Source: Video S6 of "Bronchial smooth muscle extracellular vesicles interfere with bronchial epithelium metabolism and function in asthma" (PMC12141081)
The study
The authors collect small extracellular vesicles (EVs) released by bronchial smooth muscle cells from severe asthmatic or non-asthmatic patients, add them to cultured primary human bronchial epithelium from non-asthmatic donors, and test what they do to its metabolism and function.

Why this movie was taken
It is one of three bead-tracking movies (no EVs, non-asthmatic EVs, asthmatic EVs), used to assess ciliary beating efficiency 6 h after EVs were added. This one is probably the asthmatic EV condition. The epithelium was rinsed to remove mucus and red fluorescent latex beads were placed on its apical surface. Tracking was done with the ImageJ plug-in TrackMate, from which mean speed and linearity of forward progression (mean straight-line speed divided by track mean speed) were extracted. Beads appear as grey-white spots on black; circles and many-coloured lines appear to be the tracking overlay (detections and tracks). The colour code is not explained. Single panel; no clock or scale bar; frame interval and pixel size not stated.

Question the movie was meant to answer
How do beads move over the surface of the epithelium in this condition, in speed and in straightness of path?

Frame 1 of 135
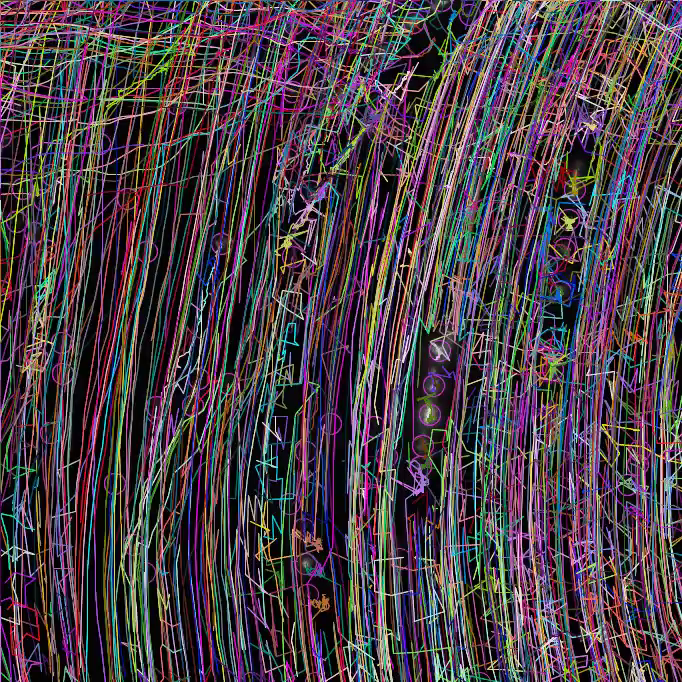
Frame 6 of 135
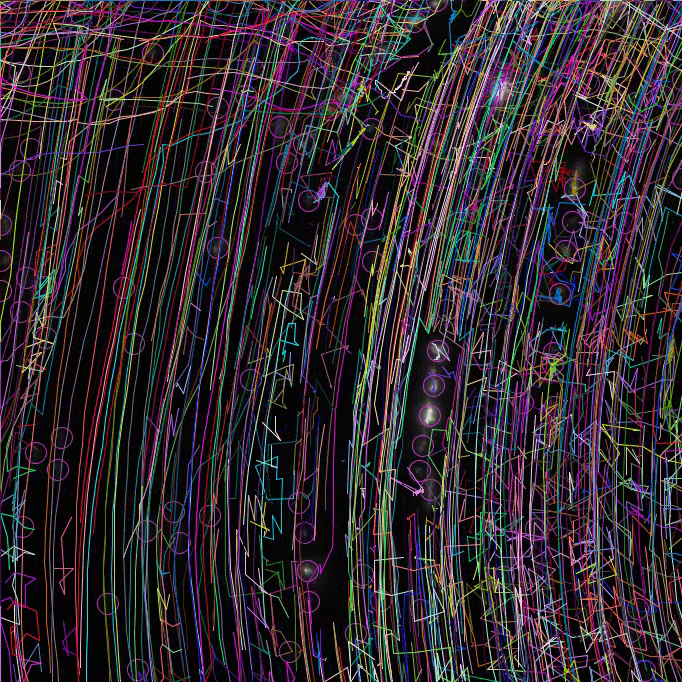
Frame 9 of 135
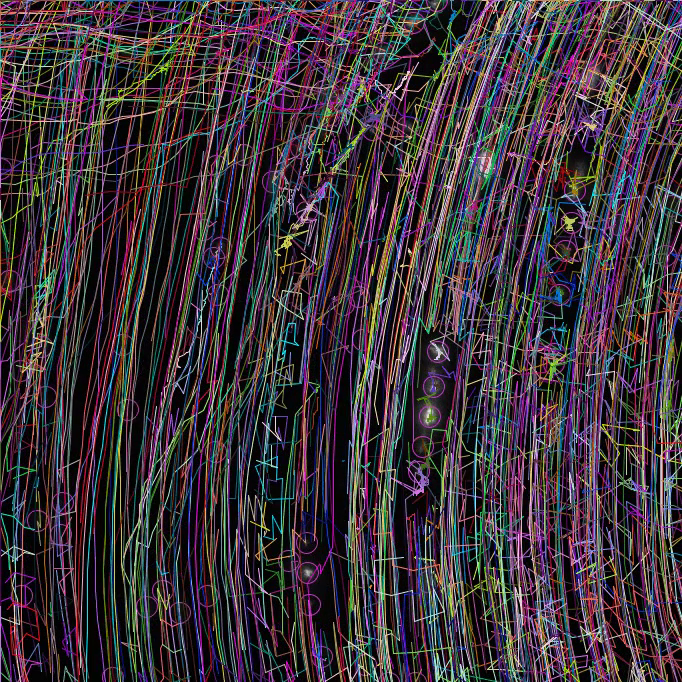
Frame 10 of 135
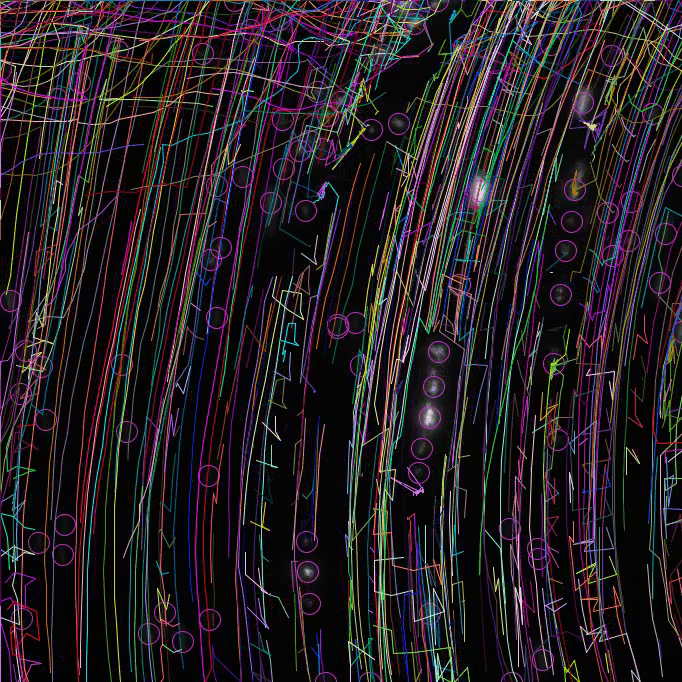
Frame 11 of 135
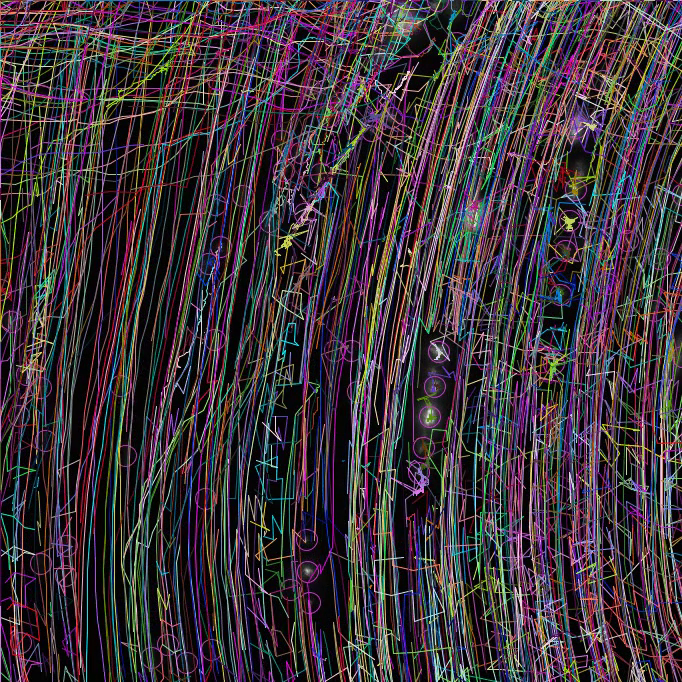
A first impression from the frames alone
Many zigzag tracks may come from the large mass, not from beads. Seen: dense, crosswise, jagged tracks are concentrated in the side-stream half and its downstream part, much the same area that the saturated mass crosses between about frames 76 and 115. Detections crowd inside the mass as it passes, while single beads followed by eye in that half run smoothly. The overlay is a whole-recording summary, so these tracks are drawn from frame 1. Inference: unstable detections within one saturated object, linked at random, account for much of the apparent disorder. This would bias both outcome measures, mean speed and linearity, through one passing object. A second zigzag ladder lies close to the lane of the elongated cluster, which fits, but a small ladder on the far side is not explained.

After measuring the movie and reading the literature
Passing bead clump creates many zigzag tracks
In one movie, probably of airway cells given vesicles from asthmatic muscle, many jagged bead paths were drawn while one large bright clump drifted through; they probably arise when software swaps crowded spots, since beads tracked earlier in the same area followed smooth paths.

Airway cilia should carry beads along smooth lanes. The paper says that vesicles from asthmatic muscle make beads faster but "anarchic". This movie, probably illustrating that condition, shows many jagged tracks. Do they belong to beads, or to one bright mass crossing at about frames 76-115?

The decisive test, TrackMate's own tracks with the mass masked, could not be run. What can be seen is place and time. Crosswise line pixels rise from 1.9% where the background was never bright to 6.4% where it was bright longest, and the gap survives matching for line density. Of 65 strictly matched crosswise links in the swept area, 56 fall in frames 76-115, about 37 above chance. The yield per candidate is no higher then; there are simply many more detections.

A second clock comes from frames caught before the overlay was fully painted, whose missing lines are nested. Dated by smooth links, lines from the passage are 18.9% crosswise in the swept area and about 3% elsewhere; early lines in the same area are 3.2%. That dating holds without links touching the mass, though the early class has only 12 dated links there. About 41% of crosswise pixels in the lower field lie in the two swept classes dated to the passage and later. The rest, including left-side ladders, is not tied to the mass.

The first reader's mechanism needs changing. Detections in the mass are not just flicker: they reappear downstream at least as often as ordinary beads, but with about three times as many sideways neighbours. Moving those positions rigidly and relinking gives 17.9% crosswise links in the mass and 4.2% in the right half earlier. Crowding alone is therefore sufficient in a simulation built on my imperfect detections. Flicker also makes zigzags, so cause remains inferred. Whether the camera saturated is unknown.

The claimed bias is not shown. In my relinking, removing the mass changes mean linearity by 0.03 at one threshold and nothing at another, and tracks on the left during the passage are also less straight. The published 6 h difference rests on five cultures per group and is absent at 24 h. One movie cannot overturn it.

No companion movie has such a mass, so repetition is untested. The source passages and figures I opened do not mention it. Linking errors in crowded fields are well known. The lesson is narrow: the jagged patch here is a poor illustration of disordered transport, and clumps should be masked.

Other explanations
1. Unstable detections in a truly saturated plateau (first reader). For: circles on flat white; weak sideways-successor excess in the mass, 0.062; simulated flicker also makes zigzags. Against: detections co-move downstream as well as beads do. Saturation may be display only. About 0.18 as main cause; probably contributes.

2. Lasting disordered flow in that half (nearest to the authors' reading). Against: same area early 3.2%, rank 2 18.9%; the early class is small. About 0.05.

3. Real brief disturbance of beads by the mass. For: same timing. Against: the mass translates smoothly; no label-free path inside it can be followed. About 0.1.

4. Dim-noise or stuck-spot detections anywhere. For: left-edge ladders and circles without a visible bead. May explain zigzags outside the swept area, including the far-side ladder; not the timed excess. About 0.02 for that excess.

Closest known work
Nearest, opened: PMC5907143. Same: linking errors are inevitable when particle density is comparable to travel per frame, and mislead biology. Differs: diffusing single molecules and not flowing beads. Left as new: only this instance, in one movie offered as an illustration.

PMC12141081 (source, opened): same movie; reads low linearity as biology.

PMC12832454 (opened): bead transport on bronchial cultures, needs at least 12 successive frames and computes directionality in subregions. No clump artefact in passages read.

PMC5510807 (opened): bead tracking of ciliary flow, 195 trajectories from 78 movies; no such artefact in passages read.

PMC5882970 (not opened; search abstract): trackers work best when displacement is below particle separation.

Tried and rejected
The bias claim was not supported. Relinking my detections: at threshold 16, mean linearity 0.65 for all (n=334), 0.54 in mass (77), 0.68 without mass tracks (257), 0.76 before frame 75 (100). At threshold 20: 0.67 (123), 0.66 (35), 0.67 (88), 0.77 (32). Removing the mass changes the mean by 0.03 or about 0. Tracks on the left during the passage are also low (0.63, 0.68), against a cause confined to the mass. Steps of 18-20 px in the mass against 17-18 px before frame 75: no large speed bias shown.

Loose link timing was weak (8.3% v 6.0% null); an end-point test was added. At null lag 2, 41 strict swept links remain in the window, against 56 at lag 1, so specificity is moderate. A check returned nothing; its saved link file was only inspected.

